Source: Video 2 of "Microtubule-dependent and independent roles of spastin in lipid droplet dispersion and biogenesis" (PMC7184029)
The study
Spastin is a microtubule-severing enzyme, mutated in hereditary spastic paraplegia; one of its isoforms, spastin-M1, is found at the endoplasmic reticulum and on lipid droplets. The authors use mouse cell lines without spastin to test what it does in lipid droplet formation and behaviour.

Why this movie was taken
It is one of a pair comparing lipid droplets in living cells; Video 1 shows wild type, this one shows spastin knockout (Spast KO) immortalised mouse embryonic fibroblasts (MEFs). Cells were loaded with oleic acid for 24 h, then kept overnight in medium without oleic acid or glucose, and filmed at the end of this starvation. BODIPY 493/503, a dye for neutral lipids, labels lipid droplets (white on black); it was added 30 min before imaging and washed away. Single panel, spinning disk confocal, 37°C, one image every 2 s for 2 min (61 frames). No clock or scale bar in the frames.

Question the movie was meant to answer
Where are the lipid droplets in a glucose-starved cell without spastin, and how, if at all, do they move over 2 min?

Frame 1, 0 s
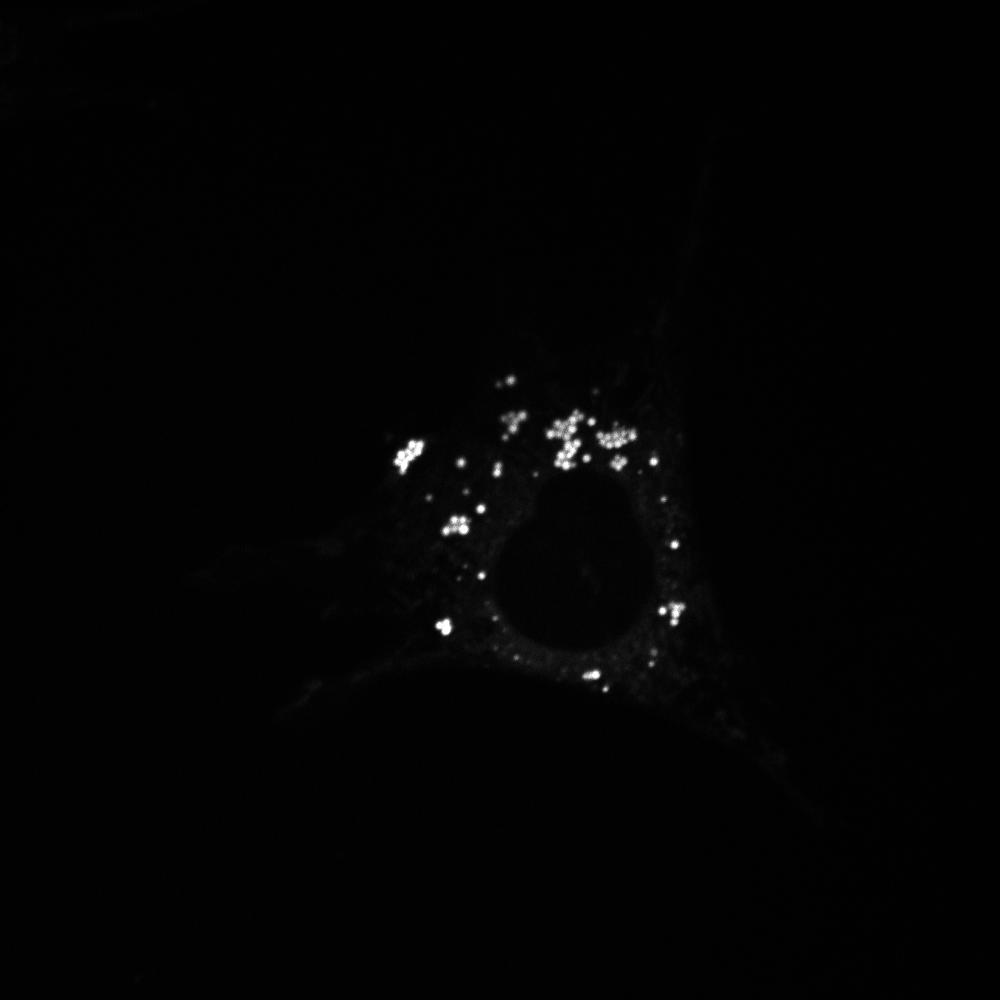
This fibroblast stores fat in lipid droplets, cores of triacylglycerol and sterol ester under a phospholipid monolayer, which bud from the endoplasmic reticulum (ER). Oleic acid loading drives their formation; when glucose runs out, lipases or lipophagy can release fatty acids for mitochondria to burn. In other starved cells, droplets spread along microtubules, carried by kinesin and dynein, which is thought to bring them into contact with mitochondria. Spastin-M1 sits on ER and droplets and can sever microtubules, so its loss could alter the tracks, the tethering to ER, or how much fat is stored. The movie tests whether droplets disperse and travel without it.

After overnight starvation, this knockout cell still holds plenty of neutral lipid, mostly in grape-like clusters. The largest crowd one side of the large, unstained nucleus, with smaller groups further out in the cytoplasm and a few single droplets flanking the nucleus. Within clusters many droplets remain separately resolved, so they seem to be held together rather than merged. The thin cytoplasm bordering the concave cell edge has few droplets, and its faint BODIPY haze is probably dye in membranes such as ER. The crowded side may contain the centrosome, but microtubules are unlabelled, and one frame cannot show motion or a difference from wild type.

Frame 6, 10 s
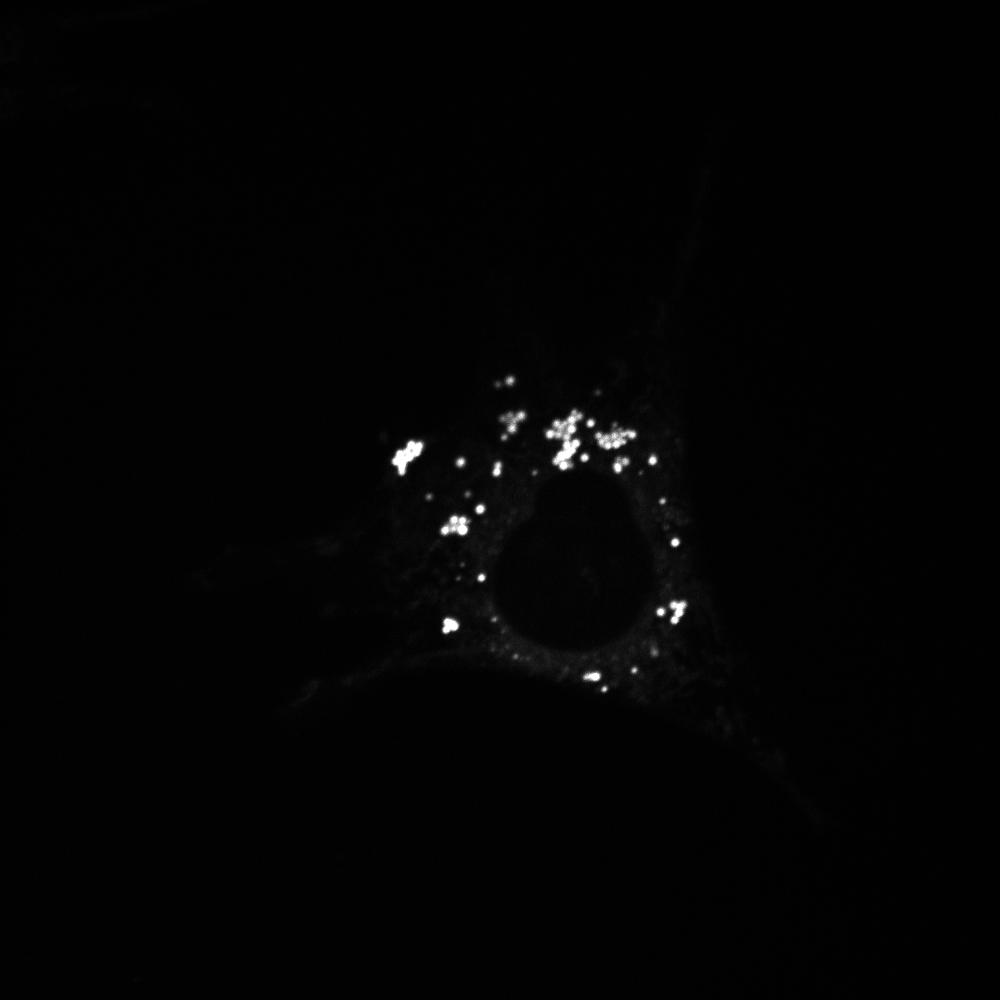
Over these 10 s the knockout cell holds most of its droplets nearly still, and the main clusters keep their places, as expected if ER, other organelles or crowded cytoplasm confine them. A few droplets do move. Below the nucleus, one small droplet breaks from its dimmer neighbour and travels about a tenth of a nuclear width toward the concave cell edge, mostly between 4 and 8 s, then slows. Such a short, directed run suggests a motor on a microtubule, although a pull from moving ER is possible; nearby droplets stay put, so it is not whole-cell drift.

The compact group left of the nucleus swings round by about 75° between 6 and 10 s and shifts a few percent of a nuclear width nucleus-ward. Its outline turns almost without changing shape, so its members are held together and something outside probably pulls or twists the whole group. In the lowest main cluster a droplet tucks in between 4 and 6 s, and small clusters above and right of the nucleus loosen or rearrange, so that cohesion is flexible elsewhere. The dye signal brightens across the cell in these seconds, so the blurring of droplets inside clusters is not evidence of fusion or new fat. Losing spastin therefore does not abolish droplet movement, but whether it reduces it needs the wild-type comparison.

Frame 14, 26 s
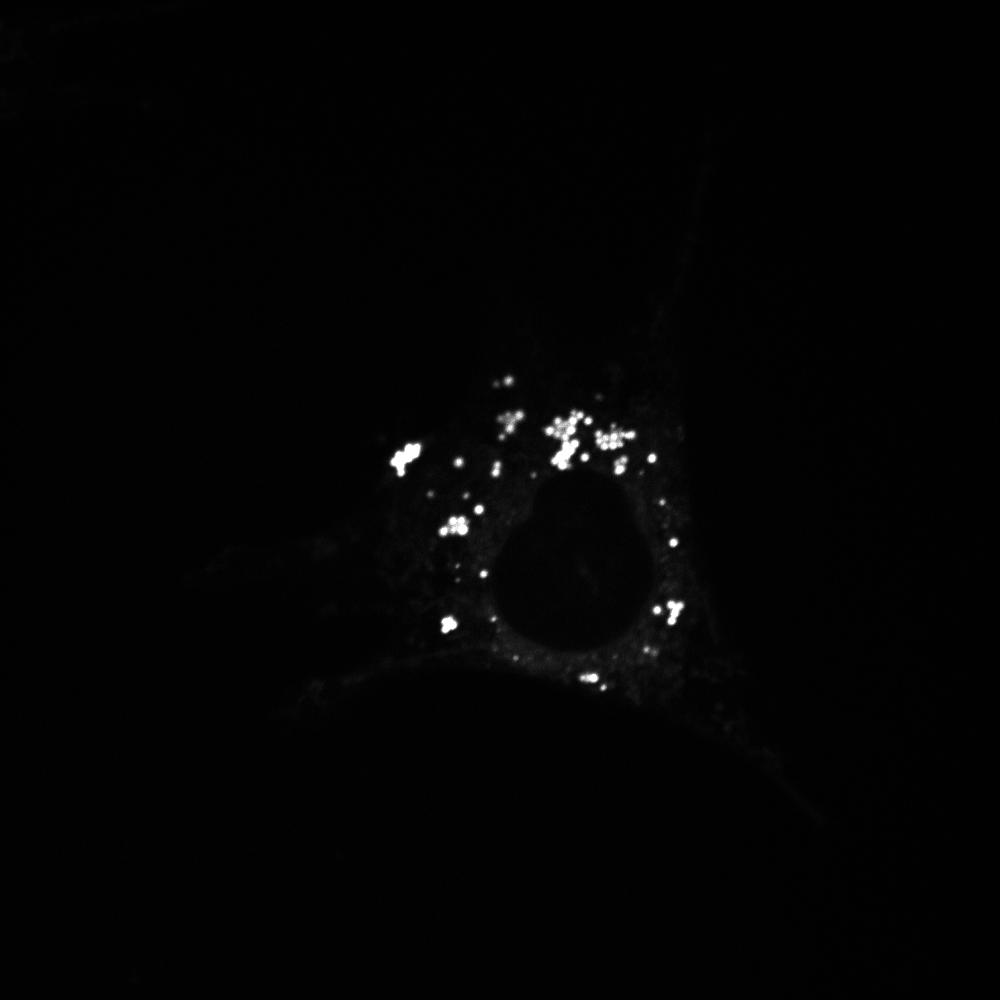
The knockout cell can still move a droplet in both directions. The small droplet that ran toward the concave edge earlier now turns back, creeping sideways until about 16 s, then running toward the nucleus by 20 s and stopping beside its dim former neighbour, where it stays to 26 s. It covers about a seventh of a nuclear width, while nearby droplets hardly move. A pause followed by a fast run back fits a switch between opposing motors, such as kinesin and dynein, on a microtubule. Recoil of an ER tether is also possible, but the droplet overshoots its starting point by about 8% of a nuclear width toward the nucleus, so passive recoil to one fixed position would not fully explain the run.

Elsewhere the clusters mostly keep their members and places, as if tethered or hemmed in. A single droplet left of the nucleus edges toward it, and in the pair above and right of the nucleus the brighter member swings nucleus-ward, so the contact is flexible. No droplets visibly fuse, and the lone traveller has gained almost no net dispersal.

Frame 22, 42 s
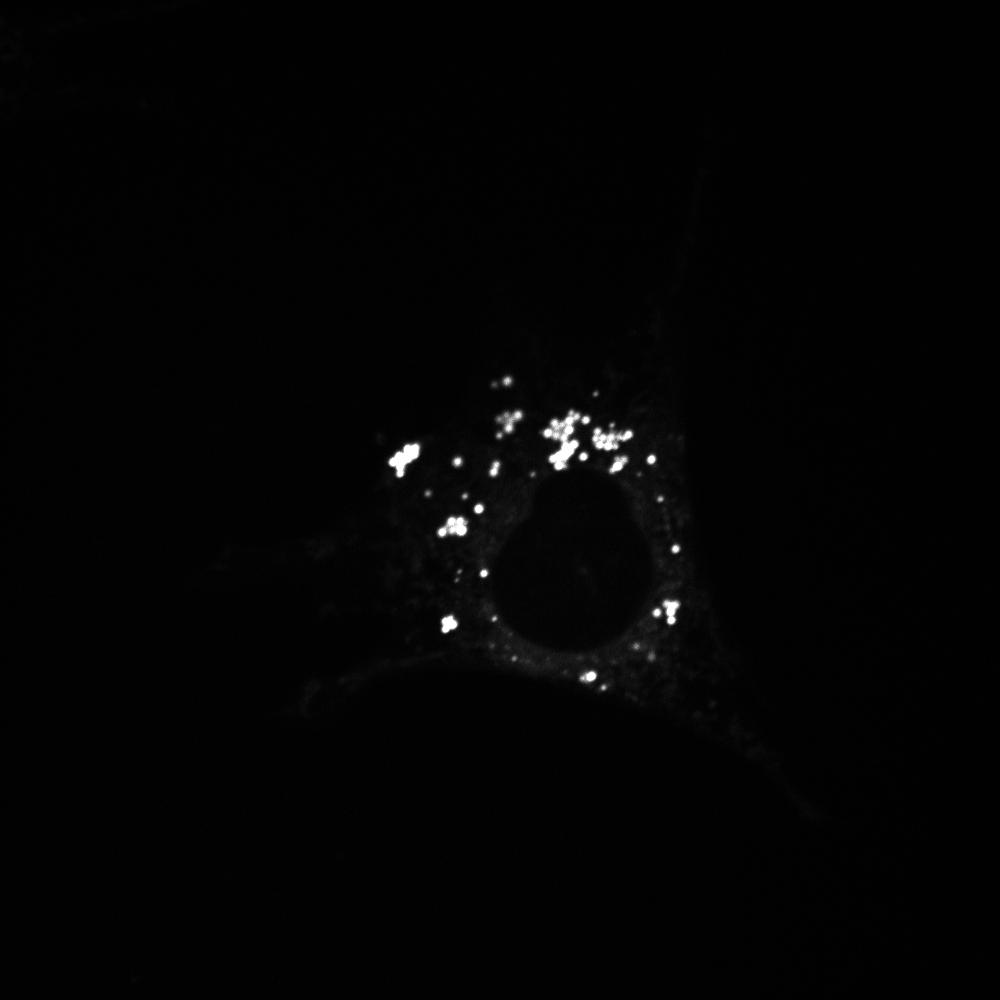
Without spastin, this cell still lets single droplets move, but over these 16 s they shift slowly and over short distances. Below the nucleus, the droplet that had returned to its dim neighbour, if I follow it correctly, leaves again, this time on the nuclear side: it moves about 7% of a nuclear width while the neighbour backs away, so their gap roughly doubles. So the reunion did not bind them stably. The gradual parting lacks the earlier burst, fitting slow ER movement or weak, competing motor pulls better than a fast run.

On the right flank of the nucleus, a lone droplet stays put until about 36 s, then slides along the nuclear border toward the small cluster below, covering a few percent of a nuclear width. That cluster's outer members lean nucleus-ward while its lowest stays, as if it were anchored there. The main clusters keep their arrangement and share only a slight common drift, so the restraint looks local rather than cell-wide.

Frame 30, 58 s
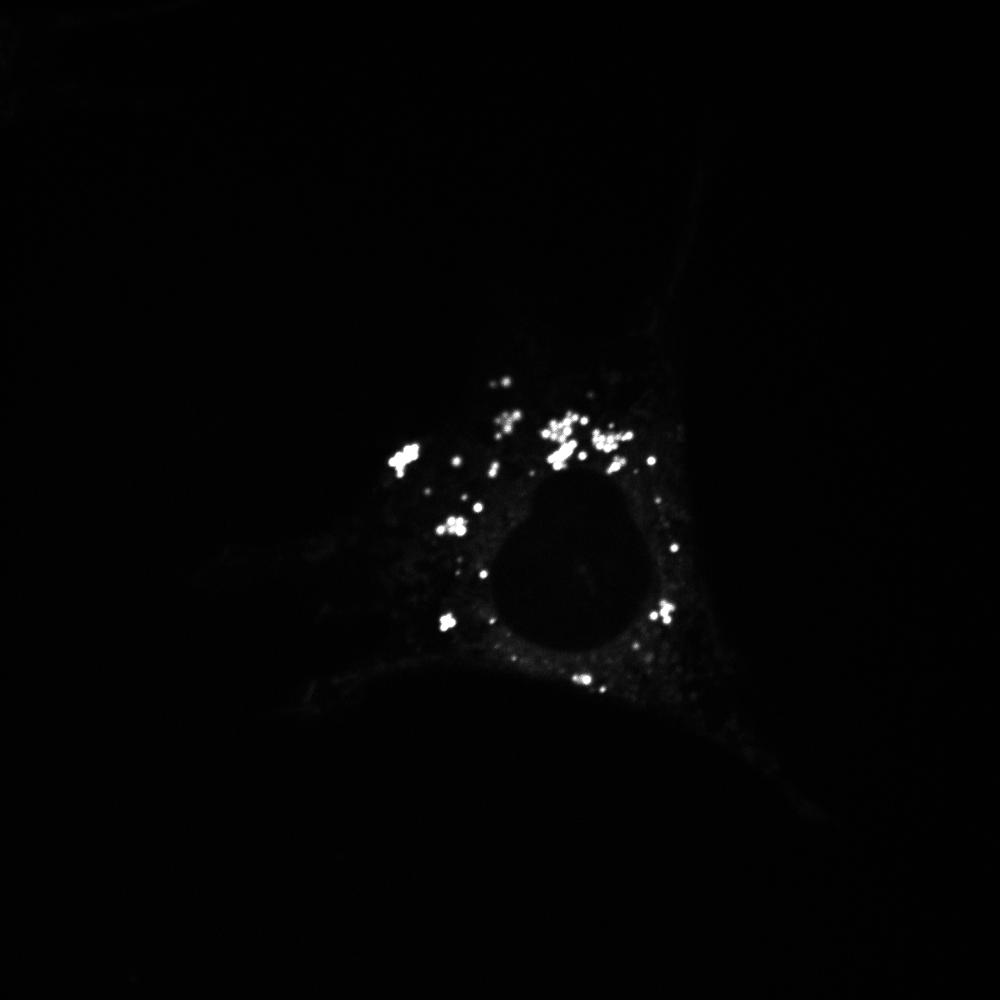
The knockout cell can still shift neighbouring droplets in sequence along the same direction. Left of the nucleus, two tiny droplets move parallel to its border toward the main clusters. One advances mostly by 50 s, and the other mostly follows after that, covering about 7% and 5% of a nuclear width. The staggered timing suggests a shared microtubule or a pulling ER strand, not a rigid link. At the concave edge, a bright droplet and its dimmer partner move together between 52 and 56 s, the partner leading. The partner also brightens, so it has probably risen into focus, and the wider gap shows a flexible contact.

The cluster right of the nucleus bends nucleus-ward, now including its lowest member, so the anchor I suggested there is loose or movable. The earlier traveller below the nucleus now stays parked, its gap from the dim neighbour no longer growing. The main clusters hold their arrangement, with no clear fusion or wide dispersal.

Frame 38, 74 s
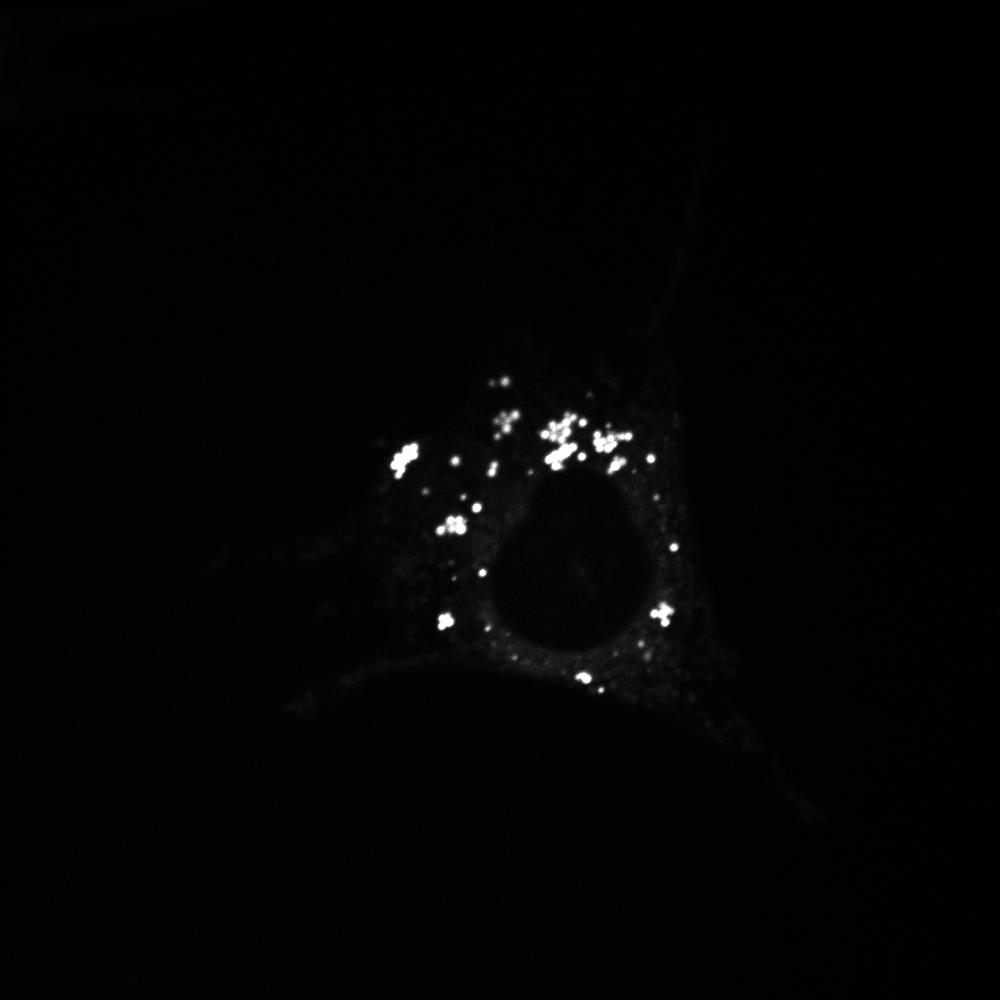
The knockout cell keeps reversing its small droplet movements, so local activity adds up to little dispersal. Left of the nucleus, the two tiny droplets that had advanced in sequence toward the main clusters now go elsewhere: one backs away from the clusters, mostly between 68 and 72 s, while the other drifts outward from the nucleus. Their different directions weaken my suggestion of a shared microtubule; flexible ER or separate motor pulls fit as well. A small droplet at the lower left nuclear border slides about 5% of a nuclear width toward the concave edge, mostly from 60 to 68 s, then stops.

Contacts also tighten. In the cluster right of the nucleus, the separate nucleus-side member closes up with the others between 68 and 72 s. By 74 s, the pair at the concave edge has also closed its gap, but two lobes remain, indicating contact rather than visible fusion. Below the nucleus, what is probably the earlier traveller leaves its parked position after 68 s and partly closes on its dim neighbour. The main clusters change little.

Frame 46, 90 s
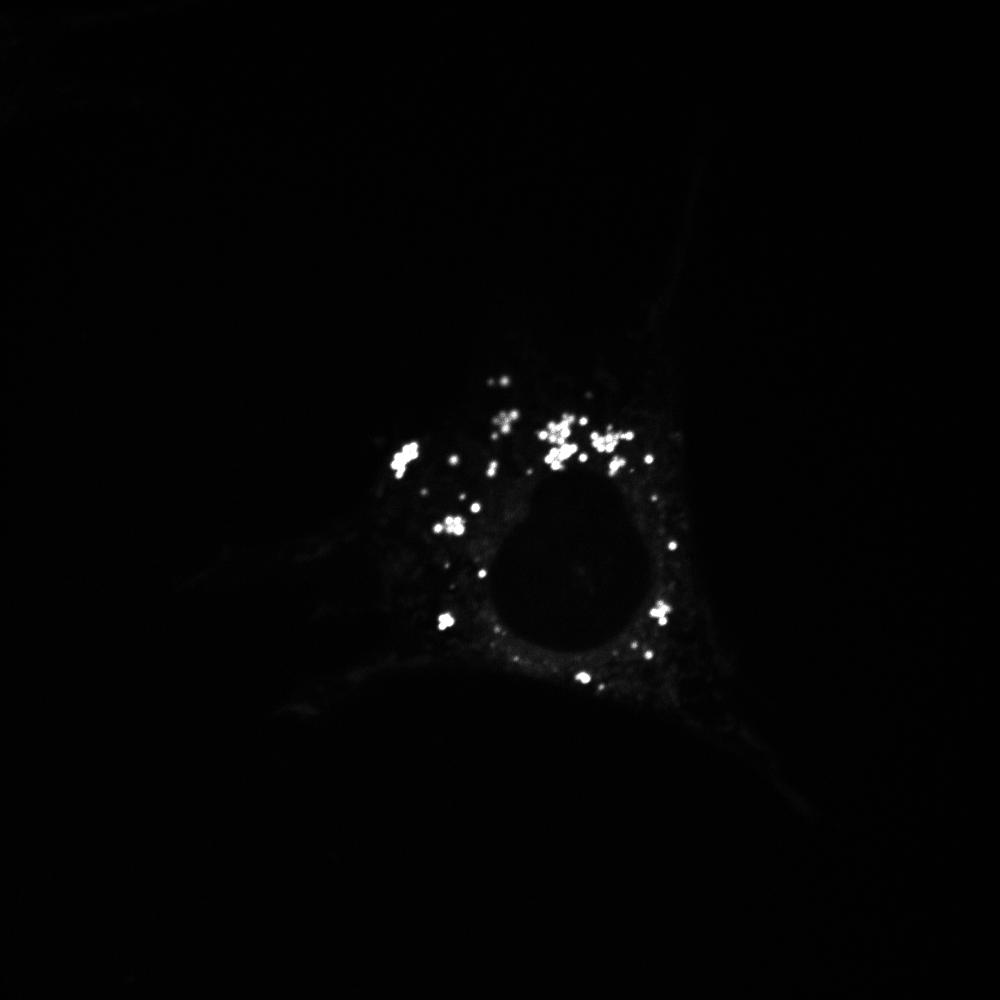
The knockout cell still moves a droplet over a sustained path, then pulls it partway back. At the lower left nuclear border, a small droplet follows the nuclear curve downward for about an eighth of a nuclear width by 80 s, stops over a fainter, nearly stationary droplet until about 84 s, then retraces rather more than half that path by 88 s, so the two are seen apart again. If the nucleus is 15–20 µm wide, typical for a fibroblast, the outward leg averages about 0.3–0.4 µm/s, compatible with motors on a perinuclear microtubule. The stop might be a brief contact with the fainter droplet, or just overlap in depth; the reversal again fits opposing motors or an elastic ER tether.

Below the nucleus to the right, the probable earlier traveller moves away from its dim neighbour until about 84 s, then comes partway back; the neighbour sharpens and brightens by 88–90 s, probably rising into focus rather than gaining lipid. Of the two tiny droplets left of the nucleus, the lower slips further from the main clusters, mostly by 80 s. In the lowest main cluster, members separate slightly, so some had been packed rather than fused. The clusters otherwise stay put.

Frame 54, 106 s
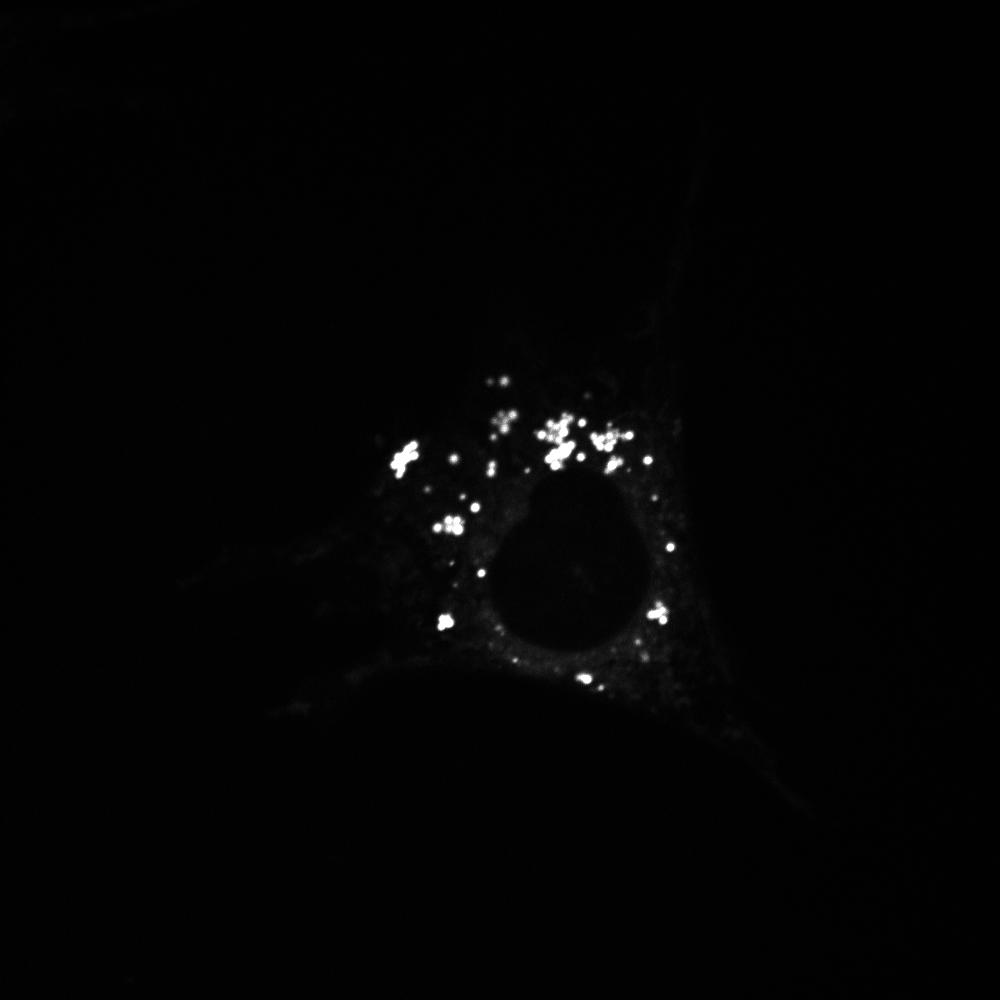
Over these 16 s the knockout cell moves droplets in depth as well as across the image plane. The droplet below and to the right of the nucleus that brightened by 90 s stays bright at 92 s, then dims from 96 s and is a faint blur by 106 s, hardly shifting sideways. Lipolysis would not normally empty a droplet in seconds, so it has probably left the focal plane, which supports the earlier reading that it had risen into focus. Its partner creeps only a few percent of a nuclear width.

Left of the nucleus, the lower tiny droplet jumps about 4% of a nuclear width toward its companion and the main clusters between 90 and 92 s, holds there until about 100 s, then falls most of the way back by 104 s. The companion shifts nucleus-ward at about 94–96 s and stays there. Jump, hold and return again look like tethered or opposed movement with little net travel, and the two move at different times, so they need not share one track. In the outermost cluster one member now protrudes more clearly, so its droplets are still separate. The other large clusters keep their arrangement apart from slight common drift.

